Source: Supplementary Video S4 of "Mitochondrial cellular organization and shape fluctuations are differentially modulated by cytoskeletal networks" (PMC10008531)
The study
The authors image living cells of an immortalized X. laevis melanophore line, untreated or after treatments that each target one cytoskeletal network (microtubules, F-actin or vimentin filaments), and measure the arrangement, shape and movement of mitochondria. These cells are large, thin and adherent, so organelles can be followed in nearly two dimensions.

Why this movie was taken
It is the control (untreated) example in a set of five movies, one per condition, used to illustrate mitochondrial trajectories. Green is EGFP-XTP, a Xenopus tau-like protein that labels microtubules, stably expressed; red is MitoTracker Deep Red FM, which labels mitochondria. Single panel, two-colour confocal time-lapse, 200 frames at 0.90 frames/s (about 1.1 s apart, about 3.7 min in total). Pixel size 0.063 µm; scale bar 5 µm. No clock is printed in the frames.

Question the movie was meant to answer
How do individual mitochondria move and change shape over seconds to minutes in a cell whose cytoskeleton has not been perturbed?

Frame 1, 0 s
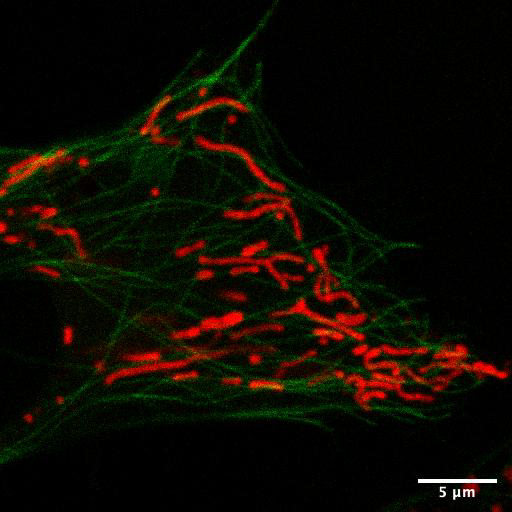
This thin, spread melanophore distributes its mitochondria along a microtubule array that serves as both track and scaffold. From other work, kinesins generally carry mitochondria toward microtubule plus ends, usually peripheral, and dynein carries them back. Opposing motors, tethering to actin and vimentin, and drag can make that transport halting and bend the flexible organelle, while fusion and fission remodel it. With all three filament networks undisturbed, the movie asks how these forces move and shape individual mitochondria.

Microtubules marked by EGFP-XTP are dense and mostly straight: they sweep toward the cell margins, gather along the concave edges and converge into the narrow upper process; in the lower corner they splay and curl. Beneath the upper edge lies a patch of diffuse EGFP-XTP without mitochondria in it. MitoTracker shows many separate organelles rather than one continuous reticulum: dots, short rods, tubules several micrometres long and a few branched forms. Many long tubules lie parallel to neighbouring microtubules, consistent with attachment or confinement along them. Near the lower tip, mitochondria are crowded, hooked and folded, probably because tracks end or bend there and the organelles buckle under load. Branched shapes could be fused mitochondria or merely overlapping ones, and fainter tubules probably lie out of focus. One frame cannot show which are moving, nor whether these shapes are a resting state or a response to imaging.

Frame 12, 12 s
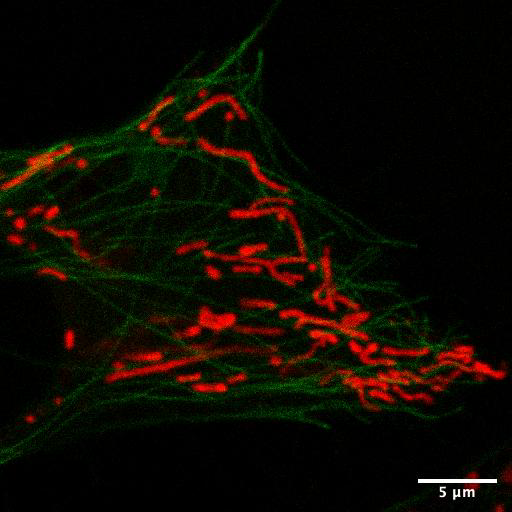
Mitochondria move independently through a largely stable microtubule array: a few travel, while most shift or bend in place. On the lower bundle, one rod slides steadily about 3.5 µm toward the cell body (roughly 0.3 µm/s) and passes a nearly stationary neighbour, so the pull is specific to that organelle rather than flow of the whole cytoplasm. Dynein probably drives it, though track polarity is not labelled. Nearby, a dot moves over 1 µm toward the tip within about 4 s, then stalls, as expected if motors compete or a tether catches it.

Forces also reshape mitochondria. A thick rod compacts into a folded clump, the apical arch bends more sharply, and the peaked tubule smooths before its inner end draws in and hooks, suggesting uneven pull along its length. Farther up, a bent tubule slides a little over 1 µm outward, its inner end following its tip, until the tip meets a branched mitochondrion; this is contact, and fusion is not yet demonstrated.

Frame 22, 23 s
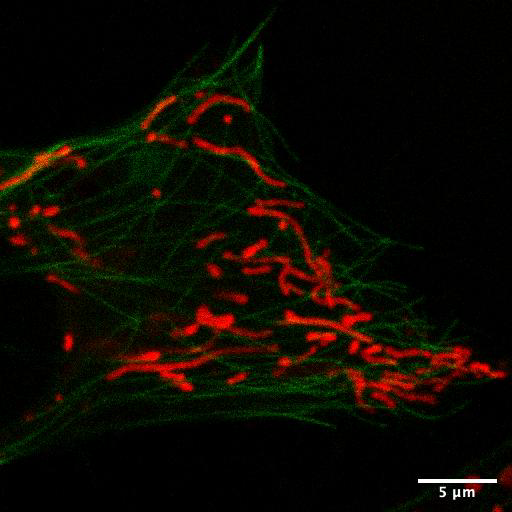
Transport now moves some mitochondria outward and others inward, and it straightens several along the way. The bent tubule that met the branched mitochondrion slides about 1.3 µm further outward, loses its sharp corner, slips past the branch tip and runs into the upright tubule. That earlier contact was therefore transient, not fusion. The branched mitochondrion and a short rod behind it also advance over 1 µm into this crowded region, where the upright tubule compacts into a knot.

Just below, another rod barely moves until about 20 s, then runs roughly 1.5 µm toward the cell body in 3 s. This sudden start amid outward-moving neighbours suggests motors engaging or a tether releasing, rather than bulk flow.

On the lower bundle, a rod moves about 2 µm inward, then stalls against the long tubule. The apical arch opens and the hooked tubule uncurls, so these bends are reversible, probably through elastic recoil when force drops or through pulling along the track.

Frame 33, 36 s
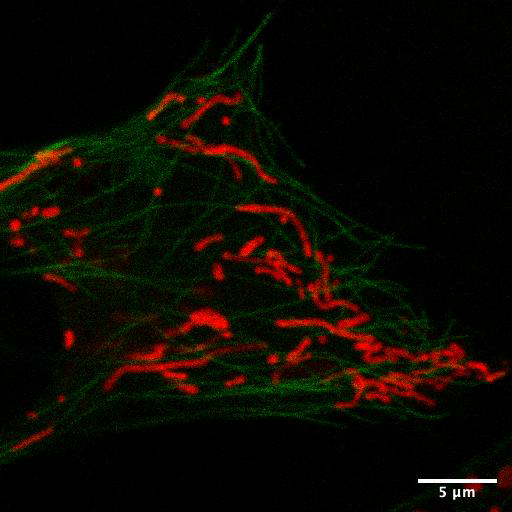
Mitochondria are changing tracks and partly backing out of the crowded region, while the microtubule array keeps its layout. The thin rod above the long arched tubule bends sharply by 26 s, its leading end turning toward the apex before the rest follows round the corner. It travels about 3.5 µm in all (roughly 0.3 µm/s), which suggests motors concentrated near the front pulling it onto a crossing microtubule. Another rod enters along the lower-left bundle at a similar speed.

The branched mitochondrion holds its shape until 33 s, then is drawn back from the knot into a compact cluster by 36 s, leaving small pieces between them. Sudden release of tension or a motor reversal would explain the recoil; whether the pieces come from fission is unclear. The arched tubule also slides inward and parts from the upright one, so that contact was separable too.

The folded clump becomes smoother as its tail shortens, probably by retraction, though the tail may have left focus. The apical arch kinks again, so its earlier opening was temporary.

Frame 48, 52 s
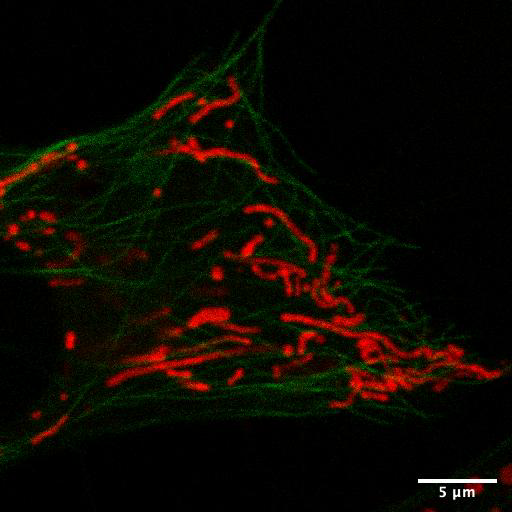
Local forces now dominate over long runs: mitochondria mostly bend, unfold or realign in place. The branched cluster opens into thin strands, a loop and short prongs, so its compact form was at least partly folding or overlap. Beside it, the upright tubule straightens away from the knot. The arched tubule first backs a further 0.7 µm inward by 38 s, then slides about 1.3 µm outward as its sharp bend flattens, so the pull on it reverses within seconds.

Tracks also steer individual parts. One apical tubule turns its outer end into the process from about 41 s, while its neighbour straightens. The apical microtubules advance about 1 µm, by growth, sliding or extension of the process. The lower-left rod slows to just over 1 µm in 16 s.

The small rod beneath the upper long tubule meets it by 41 s and is no longer distinguishable; fusion is possible, but so is overlap. A dot separates from the arched tubule, without proof they were ever joined. The clump's tail is long again by 49–52 s, so its earlier shortening was temporary or a focus change.

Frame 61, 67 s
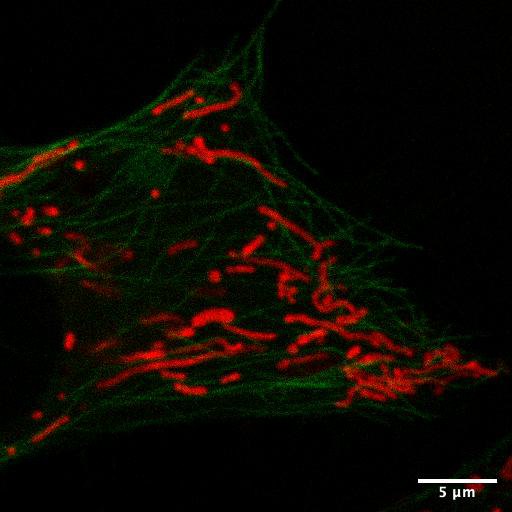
Local pulling continues to reshape mitochondria, and one division may have occurred. The loop on the branched mitochondrion opens into a hook, swings alongside the parent strand by 60 s, and lies as a separate rod by 64 s. Fission at the shared end is plausible, but so is parting of two touching organelles.

The arched tubule straightens as its inner end slides about 1 µm outward. Its outer end forks by 60 s, one arm pointing toward the margin; motors on a crossing microtubule may be drawing out a branch, though overlap could look the same. The clump's tail kinks, then straightens and reaches farther outward between 64 and 67 s, suggesting stored bending was released.

Transport remains intermittent: a rod inward of the branched mitochondrion sits still until 62 s, jumps about 1.4 µm toward the cell body within roughly 2 s, then stops. Neighbours do not follow. Below the long tubule, the hooked mitochondrion straightens and meets a dot, a possible fusion. The apical tubule does not continue into the process; its bend rounds and it slips slightly back.

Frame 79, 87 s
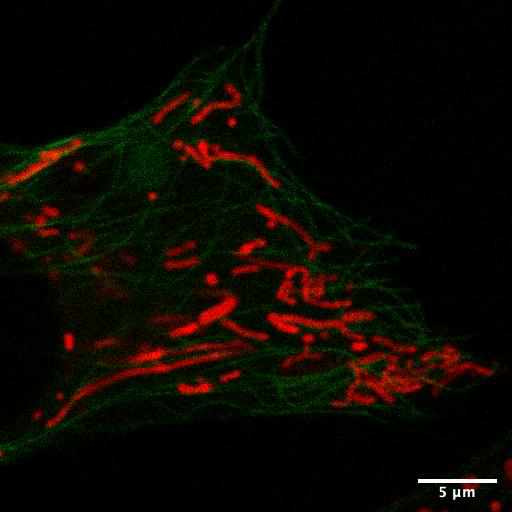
Motors and elastic recoil keep rearranging mitochondria, and contacts both form and break. The thick clump uncurls into a straight, tilted rod by about 77 s and stays straight, so its arch was a reversible bend. The tubule running down from the knot winds into a ring. Its S-shaped outer end, which had touched a thick short rod, comes away at 72–74 s; that rod was already distinct early in the movie, so this is a broken contact, not fission. The ring itself unwinds from 80 s, perhaps released from compression or pulled at its free end.

Below, the rod draws up against the long tubule into a V and leaves the dot behind by 87 s, weakening the earlier suggestion that those two fused. Another rod emerges from the cell-body side at about 77 s, runs outward over 2 µm at roughly 0.3 µm/s, then slows beside a stationary rod.

On the lower bundle, a thin rod slides nearly 2 µm outward by 74 s, dims and comes to lie against the thick rod, giving it a lumpy outline at 87 s. The lower-left rod creeps outward and meets the long tubule end to end; this could be fusion, but shared movement is still needed to show it. Near the lower tip, microtubules of the bundle bow and loop from about 81–86 s, a sign of compression or slack in the tracks themselves.

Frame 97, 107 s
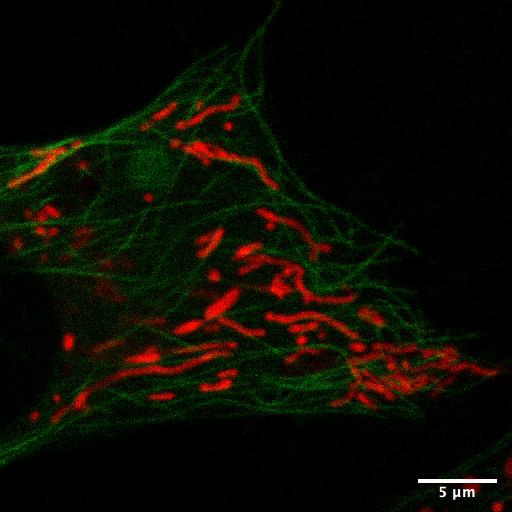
Mitochondria keep being pulled, bent and released, but two neighbours now travel as a pair. The parallel rods inward of the branched mitochondrion creep about 1 µm outward by 100 s, then move roughly another 1.3 µm within 7 s while swinging into a V. A shared track or physical link between them would explain this better than independent motors.

On the lower bundle, the lumpy thick rod stretches by 100 s and parts by 103 s: a thin piece runs inward while the thick piece shifts slightly outward. The pieces together are about as long as the thick rod plus the thin rod that came to lie against it, so two overlapping mitochondria probably slid apart, and fission need not be involved.

The ring fully unwinds, leaving a bent strand that appears continuous with the branched mitochondrion's parent strand; fusion or overlap is possible. Below, the V's short arm briefly joins the dot, then separates from both dot and long tubule by 103 s.

The apical hook straightens as the tubule slips inward. The long lower tubule's outer end also draws inward while its length kinks, consistent with compression; its end-to-end contact still does not establish fusion. Microtubules near the lower tip stay bowed into loops, so the tracks are buckling too. EGFP-XTP brightens throughout the cell over 91–94 s, which is an acquisition or display change rather than new polymer.

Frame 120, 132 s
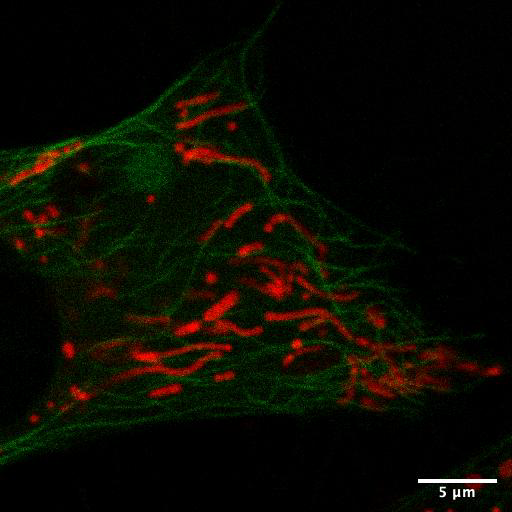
Transport on the lower bundle now comes in separate inward runs, one rod after another. The first rod travels nearly 5 µm toward the cell body by about 123 s (0.3 µm/s) and stops against material at the long tubule's inner end. Its former neighbour barely moves until then, slides about 3.5 µm within 9 s (0.4 µm/s), and leaves a smaller rod behind. They probably share tracks but engage dynein independently.

The parallel pair opens into tandem. The leading rod advances nearly 2 µm by 115 s, then slows, while the trailing rod slips back before moving outward again by 132 s. A faint microtubule aligned with them supports a shared track; their separation weakens the idea of a firm link.

The branched cluster's ring opens, and the outer tubule parts from the knot by about 123 s, by fission or the separation of touching organelles. Above it, the arched tubule's inner end hooks toward a dot, possibly fusing. At the apex, one rod shifts about 2 µm outward and its neighbour straightens toward the process, while the microtubules beside them bow into an open loop. The array as a whole is sparser and less straight than at the start; with the filaments fading relative to the diffuse EGFP-XTP around them, lost polymer, released reporter or a shifted focal plane could each contribute, but bleaching alone could not easily do so.

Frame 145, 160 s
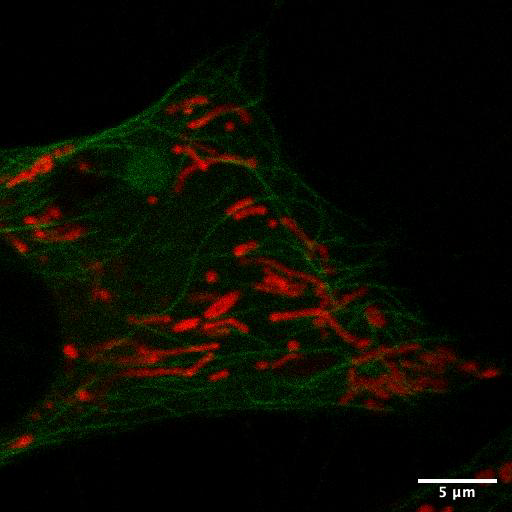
Sustained inward transport now runs alongside retraction of the apical process. The thick lower rod continues nearly 10 µm along the curved edge bundle at 0.3–0.4 µm/s, slowing only near the end. It passes the rod parked at the long tubule's inner end, so that stop was no general roadblock. The uninterrupted run suggests dynein working with little opposition, while the smaller rod left behind barely moves. Over its last 6 s the rod also appears to shorten, from about 2 to 1.3 µm, its leading end dimming. In other melanophores of this kind, most rod-shaped mitochondria retract while moving toward microtubule minus ends, because loaded leading motors lag the rear (PMC6013701); here a leading end tilting out of focus could look similar.

The microtubule strand reaching out of the apical process fades and withdraws by about 3 µm between roughly 144 and 152 s, beyond the already bowed apical microtubules, and nearby mitochondrial ends bend or shift inward. Cortical contraction or lost adhesion probably compresses both, although a focus change could exaggerate the loss at the tip.

Beneath the apex, the thick clump opens by 138–141 s, sending a 2 to 3 µm arm inward; motors may have drawn out a branch or unfolded an overlapping tubule. The tandem rods meet, then slide side by side by 151 s, showing contact without fusion. The dot near the arched tubule's hooked end now lies separate, weakening the suggestion that they had fused.

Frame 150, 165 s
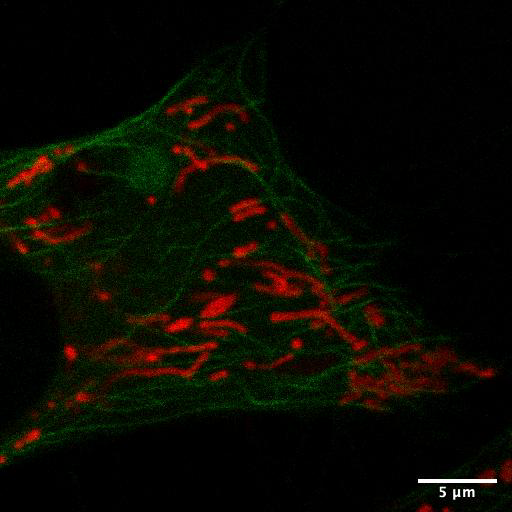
Short pulls of about a micrometre, not long runs, dominate these few seconds. The long strand of the branched cluster sends its inner end roughly 1 µm toward the cell body by 163 s, under the nearby short rod, and then stops. Its outer part keeps its place, so a motor is probably drawing out one end while the rest is held. Farther out, the dot beside the arched tubule's inner end remains separate, further weakening the idea that they had fused.

Near the lower bundle, a thin rod likewise slides its inner end about 0.8 µm inward while the dot above it drifts slightly outward. The thick rod that ran along the edge bundle has stopped and eased back outward by about 0.4 µm, as if dynein lost its advantage. It also regains its full length of about 2 µm, by elastic recovery of a compressed organelle or by its end returning to focus.

The branched cluster opens into a strand with distinct prongs, so much of its compactness was folding or overlap. At the apical arch, the outer end turns down along a microtubule, consistent with the track guiding its shape.

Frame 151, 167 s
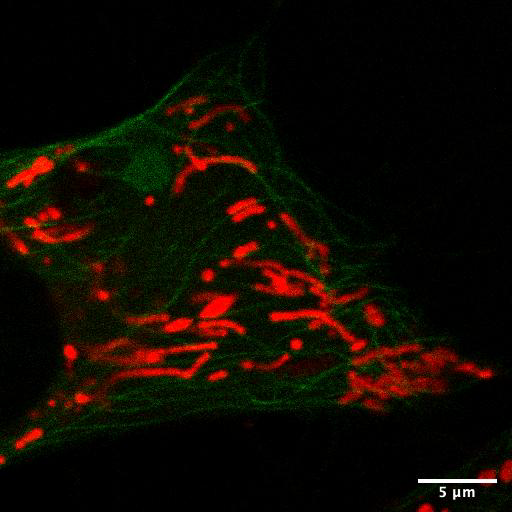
Mitochondria are essentially paused over this 1 s: tubules, paired rods and branched forms keep their shapes and neighbours, with most displacements only about 0.1 to 0.2 µm. The clearest movement is in the thin rod near the lower bundle, whose outer end draws inward by roughly 0.3 µm while the dot above it stays put. This probably continues the inward pull on its other end seen earlier, with the rest of the organelle now following. The thick rod on the edge bundle has not resumed its inward run, so its stop persists. The microtubules keep their layout, including the bowed loops at the apex.

MitoTracker brightens at once in every mitochondrion, including those of the neighbouring cell, which points to an acquisition or display change rather than a rise in membrane potential; the fuller outlines are therefore not evidence of swelling or fusion.

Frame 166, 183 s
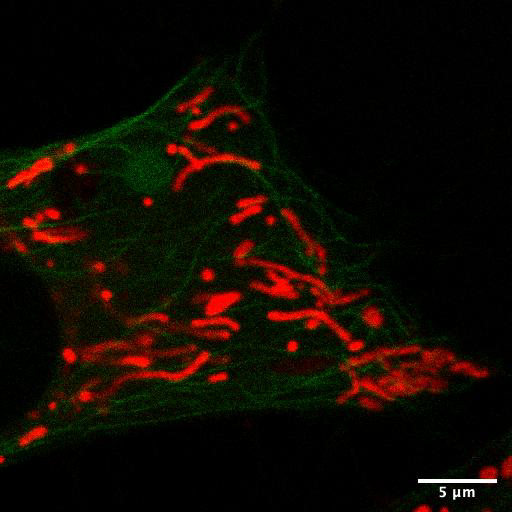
Local inward transport has resumed near the lower bundle. The thin rod that had begun drawing inward slides about 1.5 to 2 µm by 172–175 s (roughly 0.3 µm/s) and reaches the raised outer end of the long lower tubule, while the dot above it stays almost in place. Over the same seconds a thicker rod beside the oval organelle slides about 1.5 µm inward, also at about 0.3 µm/s, and fades out by 174 s. Neighbours of both rods stay put, which fits dynein acting on single organelles, not cytoplasmic flow. The thin rod then slows and dims, and by 183 s only a faint piece remains beside the tubule; slipping past it out of focus explains this better than fusion. The tubule's sharp bend relaxes meanwhile, and the outer part of the long tubule parallel to it dims from about 181 s, probably leaving the focal plane too.

The branched cluster's long strand, whose inner end had been pulled inward, backs that end outward about 0.8 µm as its length smooths into an arch, consistent with a motor letting go and elastic recoil. The short rod tilts and touches that end.

The side-by-side rods part clearly, confirming contact without fusion. The edge-bundle rod stays stalled, and an apical rod swings toward the process only after 180 s.

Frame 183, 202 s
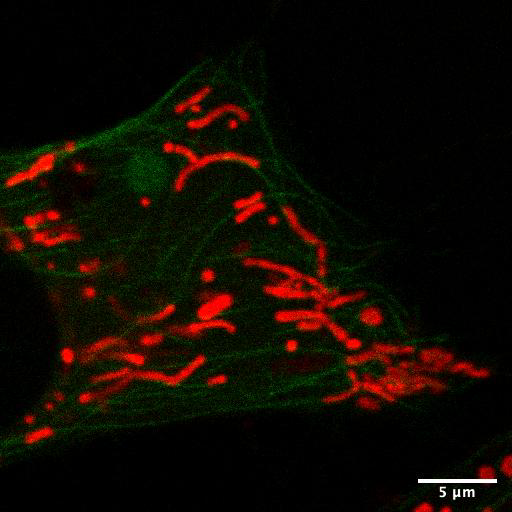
Transport is now slow and local: no mitochondrion makes a long run, and those in the crowded regions mostly creep, pivot or change depth. Near the cell body, a dot drifts inward by about 1 µm over the whole interval (roughly 0.05 µm/s), far slower than the earlier runs, so weak or repeatedly interrupted motor pulling is likely. A nearby tubule swings its outer end up alongside a curved microtubule by 202 s, consistent with capture by that track.

The short rod touching the cluster's long strand fades almost in place while the strand stays bright, so it probably dropped out of focus and the contact gave no evidence of fusion. The branched cluster draws in its inner prong and straightens outward by under 1 µm, while a thin arm in the lower tip extends inward about 1 µm. The long lower tubule kinks again, so its earlier relaxation was temporary. The edge-bundle rod only slips slightly outward, and the paired rods remain separate.

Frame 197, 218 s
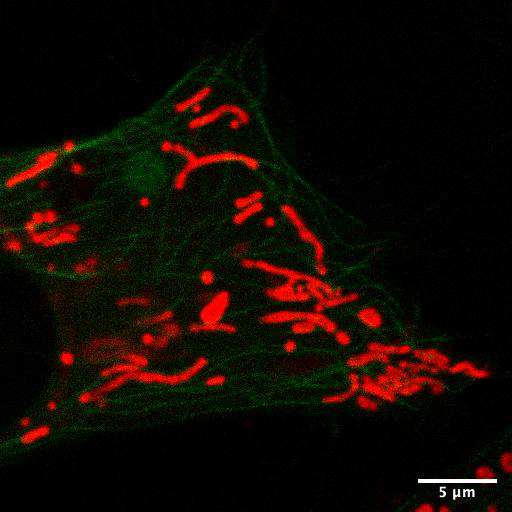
Forces on single mitochondria continue to pivot, slide and separate them, without long runs. The thick oval organelle swings roughly 25° toward upright by about 210 s and then nearly stops, its lower end meeting the tubule beneath. That tubule flattens and parts from its dimmer inner portion around 208–210 s, leaving a curled piece near a dot. Fission is plausible, but two organelles at different depths could simply have come apart.

Farther out, a tubule backs almost 1 µm inward along its length and leaves a separate dot at its outer end. Inward pulling could have divided it or broken a contact. The long lower tubule smooths its kink again, another reversible bend.

The apical arch kinks where the side tubule meets it, its turn there sharpening by about 10°, as a physical link under tension would produce, though fusion is unproven. The microtubules shift little during these 16 s, so these local changes arise without any large movement of the tracks; the array they act on is nonetheless sparse and bowed compared with its early, straighter layout.

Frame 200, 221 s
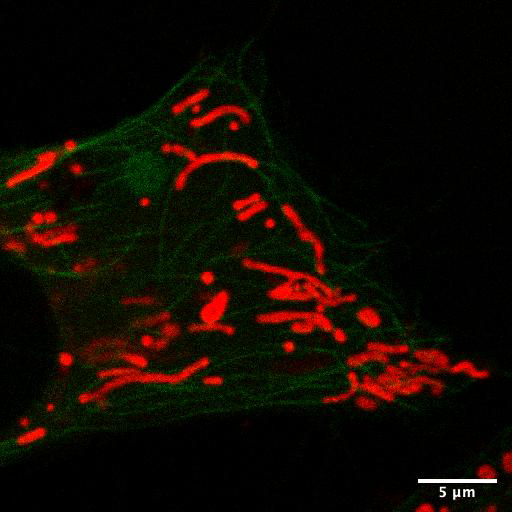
Small pulls and releases still dominate in these last 3 s, with no long run. The apical arch softens slightly beside its junction with the side tubule, but its overall turn there stays near 30° and the shift is only about 0.1 µm, too small to show that tension was released. The side tubule still touches the arch, so whether the two are fused remains open.

The paired rods slide past each other by about 0.4 µm, the lower outward and the upper slightly inward, so the two neighbours probably experience independent, opposing motor forces. The tubule that backed inward continues by about 0.3 µm, and the dot at its outer end follows. This suggests a thin remaining link or a shared track, weakening the earlier reading that the dot had been left behind.

The edge-bundle rod creeps inward about 0.2 to 0.3 µm (roughly 0.1 µm/s), probably under weak or interrupted dynein pull. The oval organelle stays put, and the microtubules do not visibly shift.

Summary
In this melanophore, microtubules guide mitochondria, while motors, tethers and elastic recoil probably set their motion and shape. Most mitochondria bend, pivot or creep, and a few run at about 0.3 to 0.4 µm/s, independently of most neighbours. Early on, rods moved both inward and outward, and one turned a corner onto a crossing track by about 26 s. From 36 to 107 s, clusters opened, a ring wound and unwound, and a clump straightened, so much of their shape was reversible folding. On the lower bundle, rods ran inward one after another from 107 s, and one continued nearly 10 µm along the cell edge by 160 s before stalling. After 165 s short pulls and releases dominated, apart from two inward slides of about 1.5 to 2 µm.

The tracks did not stay constant. The dense, straight array thinned, looped near the lower tip from about 81–86 s and bowed at the apex by about 120 s; the strand in the apical process withdrew at 144–152 s. Mitochondria remained crowded in the lower tip throughout. The EGFP-XTP brightening at 91–94 s and the MitoTracker brightening at 167 s were acquisition or display changes.

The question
The movie answers motion and reversible shape change clearly, and lasting remodelling only partly. In this untreated cell, mitochondria alternate long pauses with selective runs of 1 to 10 µm, in both directions, and bend and recover within seconds to tens of seconds. The runs at 12, 23 and 107 to 160 s show transport; 67 to 107 s shows bending and recovery. Contacts often come apart: the paired rods touch, then separate by 183 s, and the splitting rod at 103 s was probably two overlapping rods. Possible fissions at 64 and 208 to 210 s, and every possible fusion, remain unproven because overlap and focus changes look similar. Motor identity is inferred. One control cell whose microtubules change during imaging cannot stand for a steady baseline or show what each filament network contributes.

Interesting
First, the clump that straightened by 77 s later rounds into a broad oval. It is about 0.7 µm wide at 87–123 s and 0.8 to 0.9 µm by 146–165 s, before the brightening, while growing shorter; a nearby dot and small rod keep their widths. Rounding or swelling, perhaps from light stress, could explain it, since mitochondria are prone to photodamage (PMC8161535). My confidence is moderate, because tilt also widens outlines. A matrix fluorescent protein, a potential-sensitive dye and z-stacks at different light doses would test it.

Second, microtubule contrast against the surrounding diffuse EGFP-XTP falls by about half, and by the end the filament pattern bears almost no relation to the first. Meanwhile the mitochondria at the lower tip draw in by just over 1 µm. In another movie from this study, the filament pattern stays largely recognisable over 107 s, although that cell's treatment is not stated. Depolymerization, reporter release, contraction or a shift of the focal plane could contribute. I am sure of the change, not of its cause. Tubulin and membrane markers, z-stacks, lower light doses and myosin inhibition would separate these.

Third, a patch of diffuse EGFP-XTP beneath the upper edge is present from the start, becomes rounder by about 60–80 s and persists, with no mitochondria in it. It could be a soluble reporter pool, a thicker region or an accumulation. I am sure it exists, not what it is. Photobleaching recovery, z-stacks and tubulin staining would distinguish these.

